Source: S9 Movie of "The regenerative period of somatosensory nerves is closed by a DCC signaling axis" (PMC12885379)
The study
The authors use a laser to cut the centrally-projecting axon of single dorsal root ganglia (DRG) in living, anaesthetised zebrafish larvae, film what the cut axon does, and test the roles of the Netrin receptor DCC, cAMP and Rac1. To return to the spinal cord, an axon must reach the dorsal root entry zone (DREZ) and cross the cord boundary.

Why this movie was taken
It belongs to a cell-specific DCC experiment. The larva is 3 days old, Tg(sox10:Gal4+myl7:GFP);(UAS:LifeAct-GFP), without the dcc mutation, and was injected with UAS:dcc-tdTomato; the filmed DRG expresses this extra DCC. It received only DMSO (vehicle). LifeAct-GFP labels filamentous actin in DRG cells, including the growth cone; the movie is a single greyscale panel. The larva is mounted on its side; spinning-disk z-stacks (40 µm, 1 µm steps) were taken every 5 min. Filming starts about 0.1 h after the cut; the printed clock runs from 00:00:00 to 22:50:00. A red open circle marks the growth cone once re-extension begins. Scale bar 10 µm.

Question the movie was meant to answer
How do the position, shape and actin signal of the growth cone change over time after the cut in a DRG with extra DCC?

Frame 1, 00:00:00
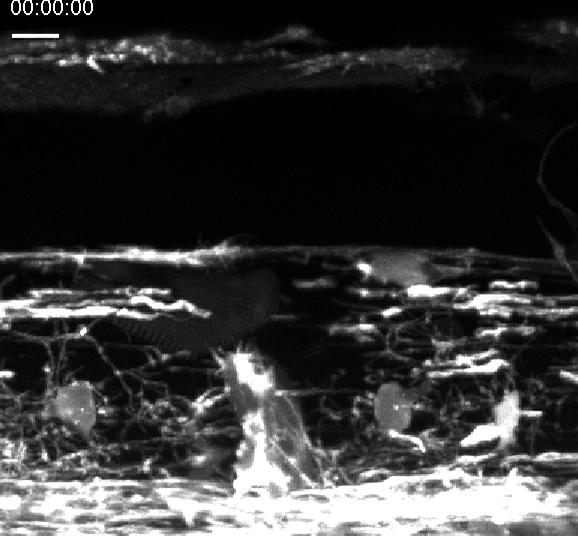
A dorsal root ganglion (DRG) sensory neuron sends one axon out to the body and another into the spinal cord, so cutting the central branch disconnects touch input from the cord. To reconnect, the stump must build a growth cone, find the DREZ and push across the cord boundary. DCC, a Netrin receptor, can steer growth cones and act on their actin through Rac1 in other systems. Here, extra DCC in this DRG tests whether the receptor alters that return; the larva keeps its normal dcc gene and received only vehicle.

LifeAct reports actin across the sox10 lineage, not only in the DRG. The short, intense parallel segments in the cord are probably oligodendrocyte sheaths, and the rounded somata with fine branches are probably oligodendrocyte-lineage cells. The actin-rich column rising between two such cells is the likeliest DRG and associated root tissue, its upper end bearing short spikes. A faint striated patch beside it looks like a muscle fibre.

The cut is only about six minutes old. No growth cone is marked, consistent with re-extension not having begun. The spikes show protrusive actin at the column's tip, but one frame cannot tell whether they belong to the injured axon or neighbouring cells. DCC-tdTomato is not shown.

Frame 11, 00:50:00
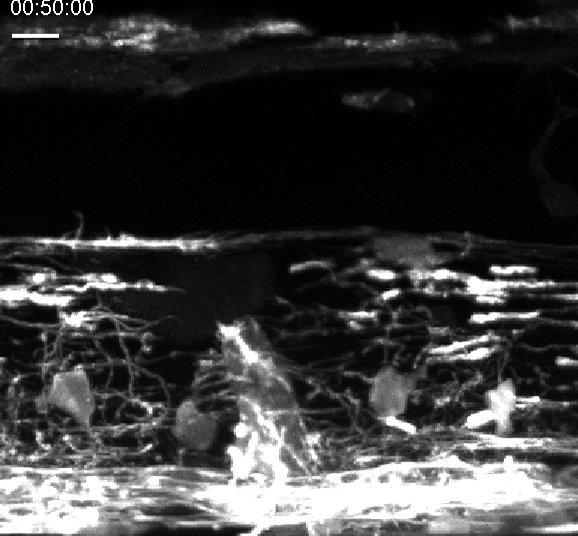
The injured DRG shows a brief burst of protrusion at the column's tip, then a pause, and re-extension has not been marked. In the first 15 minutes the spiked tip gained roughly 3-4 µm on neighbouring cells; it then advanced no further and its spikes shortened. The broad LifeAct patch beneath it narrowed to a strand along one flank, so filamentous actin is probably being redistributed after the cut, although a focus shift could contribute. Whether the strand is the stump or supporting glia is unclear.

Meanwhile the oligodendrocyte-lineage cells keep rebuilding their arbors: the neighbour's branch hub sends out a fan of fine processes arching toward the DRG. This probably reflects normal sampling of axons, and nothing here ties it to the injury. A soma beside the column became distinct, but its comb-like branches were already there and the muscle striations faded, so a change of focus may have revealed it.

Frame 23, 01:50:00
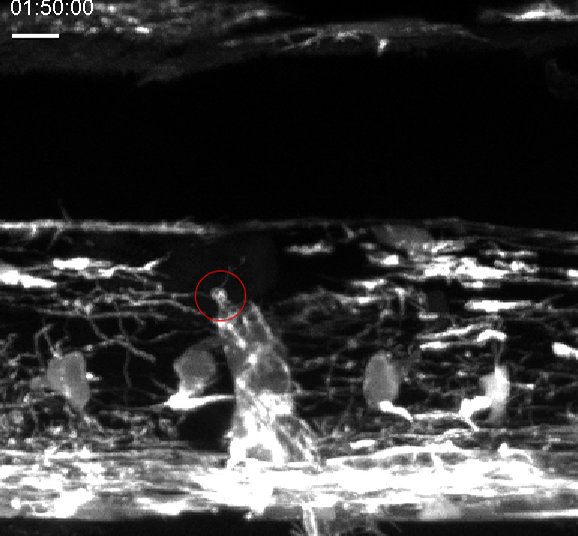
The injured axon has rebuilt a growth cone and begun re-extending, about two hours after the cut. For most of the hour the actin at the column's tip only rearranged, from a strand into a ring and then a spiky cluster, with little net advance. In the last ten minutes a small actin-rich bulb pushed out on a thin stalk, roughly 3 µm beyond the cluster once tissue drift is discounted. It is now circled. It emerges from the flank where the strand lay, so that strand probably included the stump. The slow phase may be sealing and cytoskeletal reassembly; whether extra DCC sets its length cannot be told from one cell. Faint filaments ahead of the bulb may be exploratory filopodia, or axon debris.

The oligodendrocyte-lineage soma beside the column rounded up with a bright cortical actin rim at about 01:05, then elongated toward the DRG and became a dim body beside an actin-rich wedge. Only one soma is ever seen, so this is probably a cell contracting and repolarising as it starts to move; rounding alone does not show division.

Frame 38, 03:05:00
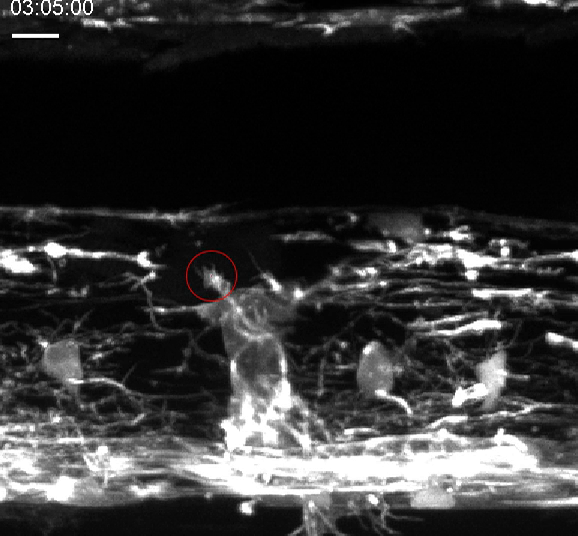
The regrowing axon is probing more than it is travelling. Its growth cone pushed out about 3 µm by 02:30 as a small curled veil, withdrew to a stub within ten minutes, then pushed out again; after tissue drift, it ends only about 2 µm beyond its starting point. It now sits on a short actin-rich stalk with several fine filopodia at its front. This cycling suggests actin assembly alternating with collapse or retraction, perhaps because adhesion or a guidance signal is not yet strong enough to stabilise the advance. Nothing yet shows that it has reached the DREZ or crossed the cord boundary.

The oligodendrocyte-lineage cell beside the DRG probably migrated. Its soma rounded again with a full actin rim at 01:55-02:00, a dim process leading toward the DRG, then vanished from that spot by 02:15, leaving a tapering tail that thinned. Dim cytoplasm and branches then appeared on both sides of the DRG's tip, suggesting that the cell moved behind it in projection.

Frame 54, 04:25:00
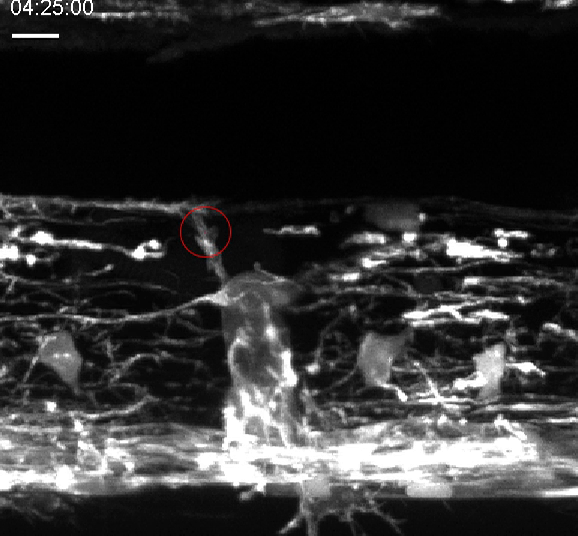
The regrowing axon has switched from probing to sustained extension, and an actin-rich strand now links the DRG to the process running along the dorsal edge of the cord. Until 03:30 the growth cone stayed a compact bulb while the spiky tip of that dorsal process sent out fine filopodia above it. By 03:45 a strand spanned the gap, and it has persisted for 40 minutes. The marked growth cone is about 7 µm farther on after drift, with a small side lobe. Adhesion to the dorsal process could have stabilised earlier protrusions, but the upper strand might instead be an extension of that process. Contact near a possible entry site is therefore plausible; crossing is not shown.

The presumed oligodendrocyte-lineage cell stayed at the DRG's tip through this interval. Its actin-rich peak near the growth cone flattened into a dim cap, while several fine branches gave way to one thick process along the cord.

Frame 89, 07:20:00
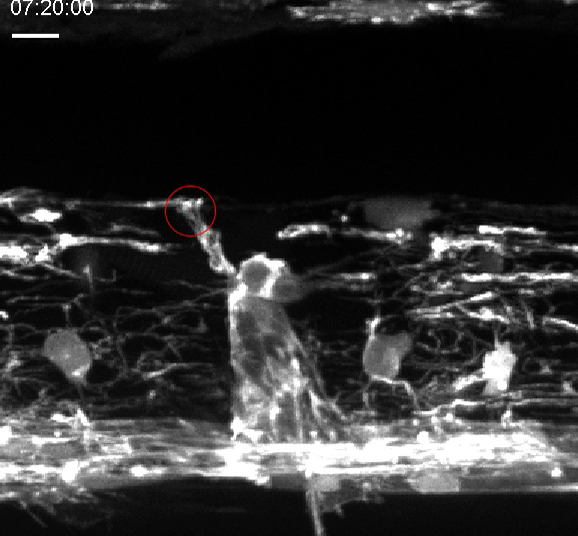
The regrowing axon has reached the dorsal edge of the cord, but at the second attempt. By 05:00-05:10 its growth cone had swung about 4 µm along the cord and splayed into a web of thin branches just beneath the dorsal process; that web collapsed, and by 05:50 the cone was a fork on a thin strand, set back by about 3 µm. It then advanced as a broader, looped cone that briefly put a spike past the edge at 06:50. From about 07:00 it ends in a short, actin-rich crossbar beside the dorsal process, about 6 µm farther on than at 04:25 after drift, and its stalk is brighter. Probably it is spreading and adhering there, with actin-driven filopodia testing the boundary; entry into the cord is still not shown.

The presumed oligodendrocyte-lineage cell at the DRG's tip divided. Its thick process thinned, its soma rounded by 06:20 with a complete cortical actin rim, as cells do when stiffening for mitosis, and two apposed daughters replaced it by 06:50. They remain together, their shared region actin-rich. A DRG-associated glial progenitor is an alternative identity; nothing ties the division to the injury.

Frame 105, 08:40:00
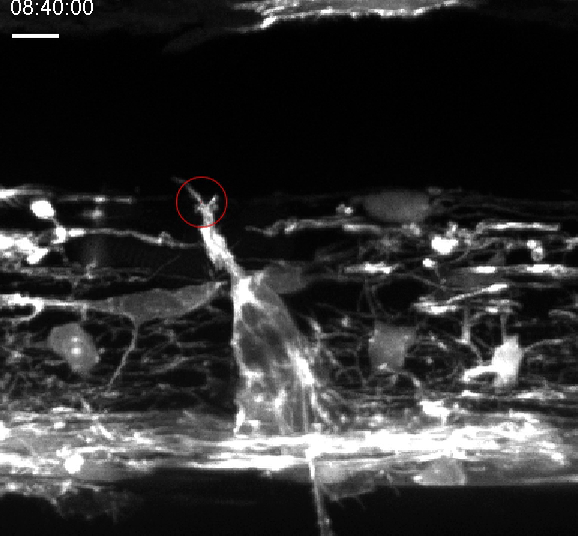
The regrowing axon has not converted its contact at the cord's dorsal edge into visible entry; it let go and resumed probing. Its actin-rich crossbar, about an hour old, held until about 08:00, then collapsed by 08:15 to a thin hooked tip as the neighbouring dorsal process dimmed and separated. By 08:40 the cone had forked and sent out a filopodium about 8 µm long that runs obliquely along the cord, its tip just clearing the edge, although the cone's body sits about 2 µm back after drift. The stalk stayed thick and actin-rich, so the axon remains supported. Earlier adhesion was probably too weak for invasion; the filopodium points along and over the visible edge, and a projection cannot show boundary crossing.

One daughter at the DRG's tip migrated away while the other remained as a dim soma. It extended a leading process along the cord by 07:35; its soma then squeezed into that process and moved roughly 20 µm, mostly between 07:45 and 08:25. Its branched, migratory form favours an oligodendrocyte progenitor over DRG-associated glia.

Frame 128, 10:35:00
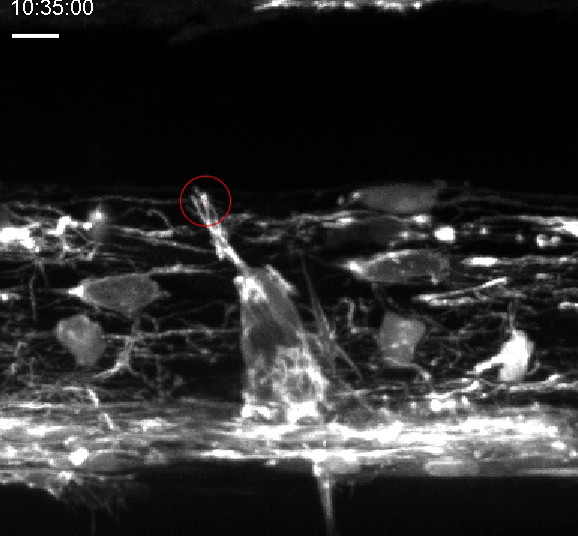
The regrowing axon has stalled at the cord's dorsal edge, active but going nowhere. Its growth cone sent two parallel filopodia beyond the edge by 09:00, shortened to a stub by 09:20, sent out another by 09:40, then kept only short ones. It now ends in a brush of fine actin strands, with no net advance after drift, and the stalk's lower part has thinned. Protrusions form readily but are not stabilised, so actin assembly itself is probably not limiting; adhesion or invasive force may be. Entry is still not shown.

The daughter left at the DRG's tip also migrated, gliding about 25 µm along the cord away from its sibling, mainly after 09:20. The sibling drew its tail off the DRG, briefly reached back at 09:55, and elaborated a branched process, consistent with oligodendrocyte progenitors dispersing after division.

Within the ganglion base, an actin ring at 10:15 became a lacy mesh, perhaps cortical actin of rearranging glia or neurons; a focus change is possible.

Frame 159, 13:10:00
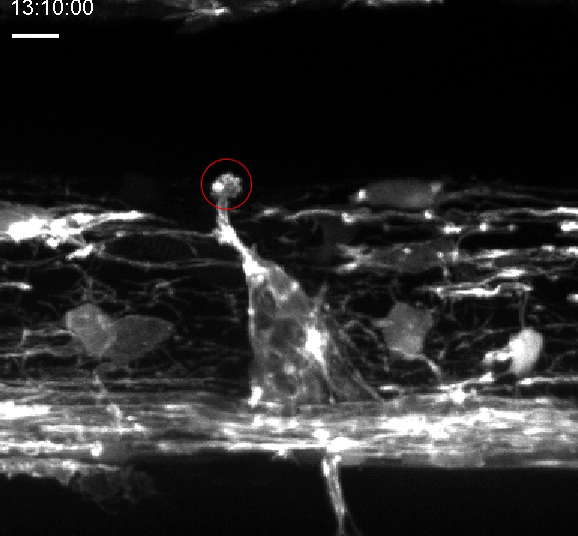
The regrowing axon ends this interval only slightly displaced, after first losing ground. By 11:25 its growth cone had shortened onto a thick, actin-rich stalk with its tip bent along the cord. Apart from two slender filopodia at 11:55-12:05, it stayed a short stub, packed with filamentous actin around 12:35-12:45, when the LifeAct signal of the cone and adjoining stalk was about twice its usual level. It then pushed out again and now ends in a rounded, speckled bulb about 6 µm wide, roughly 4 µm from its earlier position after drift, mostly along the cord. The bulb sits level with the dorsal edge, so neither entry nor a route over the cord is shown. Long filopodia are gone, suggesting that actin has shifted into ruffles or small foci; a stalled, bulb-like ending is an alternative.

The ganglion's opposite shoulder raised an actin-rich bleb between about 11:45 and 12:25, then flattened, while actin gathered along that flank, probably through reshaping of glia or neurons.

The first migrating daughter rounded with a bright actin rim at 10:45, then without dividing shifted about 10 µm, mostly ventrally, by 11:00 to lie against a neighbouring soma. It extended a process toward the DRG, then withdrew it by 13:10, consistent with continued sampling.

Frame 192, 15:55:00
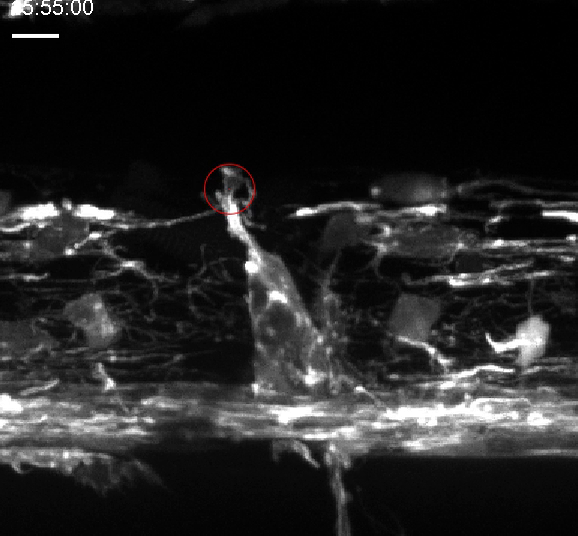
The regrowing axon remains stalled at the cord's dorsal edge, reshaping its growth cone without gaining ground. The rounded bulb narrowed into a finger by 13:40, contracted to a spiky cap at 14:05, extended again by 14:30 to a few µm past the edge, then drew back and broadened from about 14:55 into a lobed, then forked and looped, veil. This renewed remodelling argues against my alternative of an inert, bulb-like ending. After drift, the tip has made no net advance. The stalk loosened into two strands around 14:30 and is now compact again. A thin process from the oligodendrocyte-lineage side meets the cone's base from about 15:05 and persists; contact is plausible, but overlap in projection could explain it. Entry is still not shown.

Within the ganglion, the actin-rich patch on one flank held until 15:00, then dispersed by 15:30, while an arc of actin outlined a rounded cell, perhaps a neuron–glia border.

An oligodendrocyte-lineage cell roughly 35 µm along the cord from the DRG divided. It brightened and rounded from 14:00, carried a complete cortical actin rim by 14:20, and split at 14:35-14:40 into two apposed daughters. An intense actin focus between them, probably the remains of the division furrow and its bridge, faded slowly as they stayed together. The dim migrating daughter from the earlier division lay alongside and moved off by 15:30.

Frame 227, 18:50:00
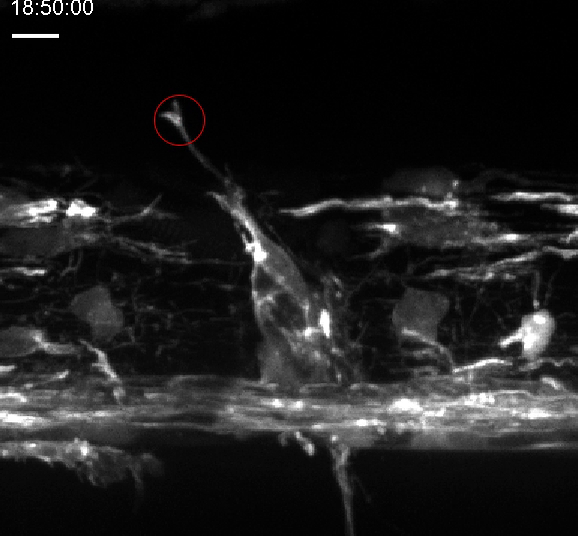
The regrowing axon has broken its stall, but by growing obliquely away from the cord. Its growth cone advanced roughly 14 µm by 16:25 on a thin side branch and a few µm more by 16:30-16:55, then nearly stopped. It now lies roughly 7-11 µm past the cord's dorsal edge, so the axon may be bypassing the entry region; no turn along the cord, as entered sensory axons make, is seen. Having few footholds at the boundary, the axon may have found an easier path over it. Actin around the leading cone fell by about two-thirds within an hour of leaving the edge while neighbouring cells barely dimmed, so the outer branch carries far less filamentous actin than the cone and stalk at the edge. One cell cannot show whether extra DCC contributes.

The old ending stayed at the edge as a forked, actin-rich stub until about 17:20, then shrank to short spikes, as if the branches competed and the outer one persisted. The leading cone thinned to a faint tip at 17:50, rebuilt a small bulb, and now forks, so it is still sampling.

The oligodendrocyte-lineage process at the stalk withdrew by 17:20; any contact was temporary. Another dim, presumed oligodendrocyte-lineage cell, about 20 µm from the DRG's tip, rounded at 16:05-16:20 and split into two by 16:30. A compact actin-rich body beside the ganglion's flank recurs from 16:25, its owner unclear.

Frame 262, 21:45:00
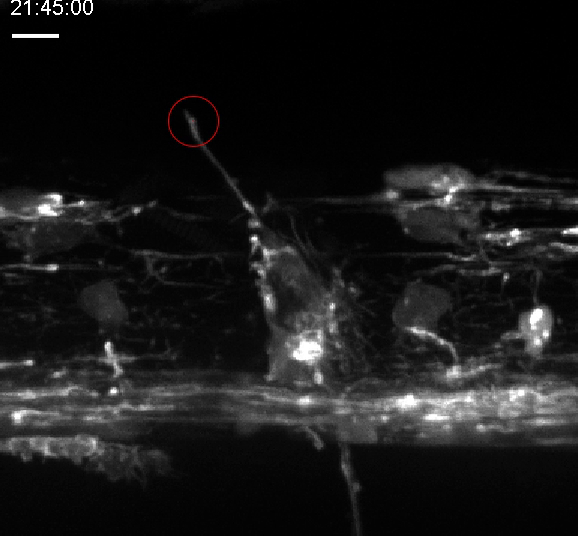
The regrowing axon made one more bid beyond the cord and could not hold it. Its growth cone, forked and then compact with little movement until about 20:10, sent its leading tip about 10 µm ahead by 20:20, carrying the actin-rich bulb with it. By 20:30 the bright cone had dropped back to its old branching point, leaving a faint thread ahead. That thread was not simply a dead remnant: actin lit its tip again at 20:50 and a process reached out along the same line at 21:25, so the axon probably kept or repeatedly rebuilt a slender leading filopodium. None of these attempts consolidated. The axon now ends in a slim, dim tip roughly 3 µm behind its 18:50 position after drift. A leading edge without firm adhesion would lose ground this way. The old stub is no longer distinct, and actin along the stalk's base and ganglion flank has broken into puncta. Entry is still not shown.

Within the ganglion base, an arc of intense actin at 21:00 closed around a small round body by 21:15, then became a compact patch, perhaps an engulfed or dying cell, or a dividing one. The flank's actin body had stretched into a rod and then faded, so it was probably cortical actin of an edge cell.

The nearby thick oligodendrocyte-lineage process is gone by 21:45, withdrawn or out of focus.

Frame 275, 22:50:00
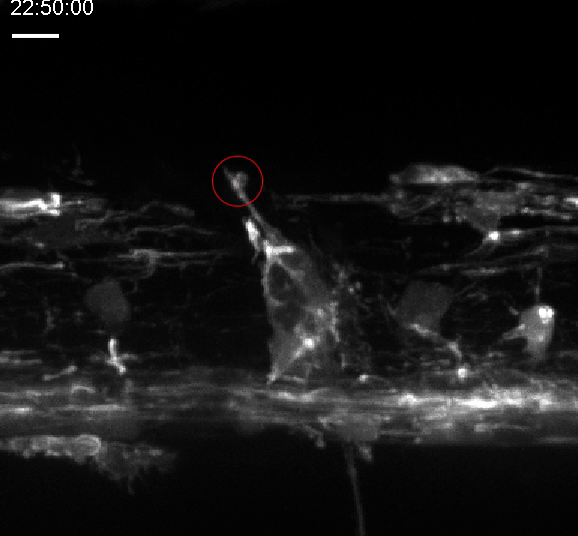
The regrowing axon gives up all of its outgrowth beyond the cord and ends the movie without visible entry. Its slim tip stayed extended and briefly hooked around 22:05, then retracted about 14 µm between 22:20 and 22:50, roughly 0.5 µm per minute. It now ends in a small, actin-rich bulb level with the cord's dorsal edge, close to where it stalled earlier. A shortening stalk with a rebuilt, brightening cone suggests active retraction, probably contractile pull exceeding weak adhesion, rather than degeneration. As it withdrew, an actin-rich spike grew out beside the stalk's base from 22:30, probably the old stub reviving, as if branches compete for actin and membrane. Whether extra DCC contributes cannot be judged from one cell.

In the ganglion base, the intense actin patch opened into strands, ringed a small round body at 22:30, then shrank to a focus; no daughters appeared, making division less likely than engulfment or cortical remodelling. Actin now outlines several dim, rounded compartments above, perhaps neuronal somata bordered by glia.

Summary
A DRG neuron whose central axon is cut must rebuild a growth cone, extend to the DREZ and push through the cord boundary, using actin-driven protrusion, adhesion and probably invasive force. This axon managed the first steps but never visibly entered. After a brief early burst of protrusion, the growth cone emerged at about 01:40–01:50, cycled between extension and withdrawal until 03:30, then extended. It splayed just beneath the cord's dorsal edge at about 05:00, fell back, and returned to form an actin-rich crossbar there from 07:00 that collapsed by 08:15. It then stalled at the edge until about 15:55, repeatedly remodelling between filopodia, stub, bulb and veil. By 16:25 a side branch had carried the leading cone about 14 µm obliquely away, beyond the edge. A further 10 µm reach at 20:20 was lost by 20:30 and not consolidated by later attempts, and the tip retracted about 14 µm between 22:20 and 22:50, back to the level of the edge. Probably protrusion was plentiful but poorly stabilised. Nearby oligodendrocyte-lineage cells meanwhile sampled, migrated and divided.

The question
Position and shape are clear: an early filopodial cone (03:05), a crossbar at the dorsal edge (07:00–08:00), a forked cone with an 8 µm filopodium (08:40), a looped veil after hours of stalling (15:55), then growth beyond the edge (16:25–20:20) and retraction to a small bulb (22:50). Filamentous actin was concentrated in the cone and adjoining stalk during the hours at the edge, in repeated peaks mostly lasting about 15–30 minutes, the strongest near 12:40; these values are approximate because bright pixels are clipped. The signal fell by about two-thirds within an hour of leaving the edge at 16:00 while neighbouring cells barely dimmed, so bleaching does not explain that drop; the slower dimming after 20:30 is partly shared by the whole tissue. It rose again as the tip retracted. Unmanipulated zebrafish DRG axons also reach the DREZ, make short-lived actin peaks and retract without entering (PMC6996490), and the axon in this paper's vehicle control film without extra DCC extended and then shortened back to its ganglion. Failure here therefore needs no extra-DCC effect, although it fits one acting through Rac1, since forced Rac1 activity blocks entry of developing DRG axons (PMC6362287). The projection cannot prove that entry never occurred, DCC-tdTomato is not shown, and one cell cannot reveal what extra DCC did.

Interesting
1. Branches may compete. The old ending shrank as the outer branch led (after 17:20), and a spike grew beside the stalk's base as that branch retracted (22:30). Shared actin, membrane or microtubules could explain this. Confidence is moderate to low. Ablating one branch while imaging microtubules would test it.

2. Three presumed oligodendrocyte-lineage cells rounded and divided: one at the DRG's tip (06:20–06:50), whose daughters both left along the cord by 10:35; one about 35 µm away (14:35–14:40), whose daughters stayed together; and a dim one about 20 µm away (16:25–16:30). Confidence is high for division, moderate for identity. Divisions away from the DRG suggest general proliferation in the larval cord, but injury could still stimulate it; comparing uncut DRGs with an olig2 reporter and a nuclear marker would test this.

3. Actin encircled a small round body in the ganglion base (21:15, again at 22:30), without daughters appearing. Glia may be engulfing a dying cell or debris, or cortical actin may simply be rearranging. Confidence is low. Separate neuronal and glial membrane markers with an apoptosis reporter would distinguish these.

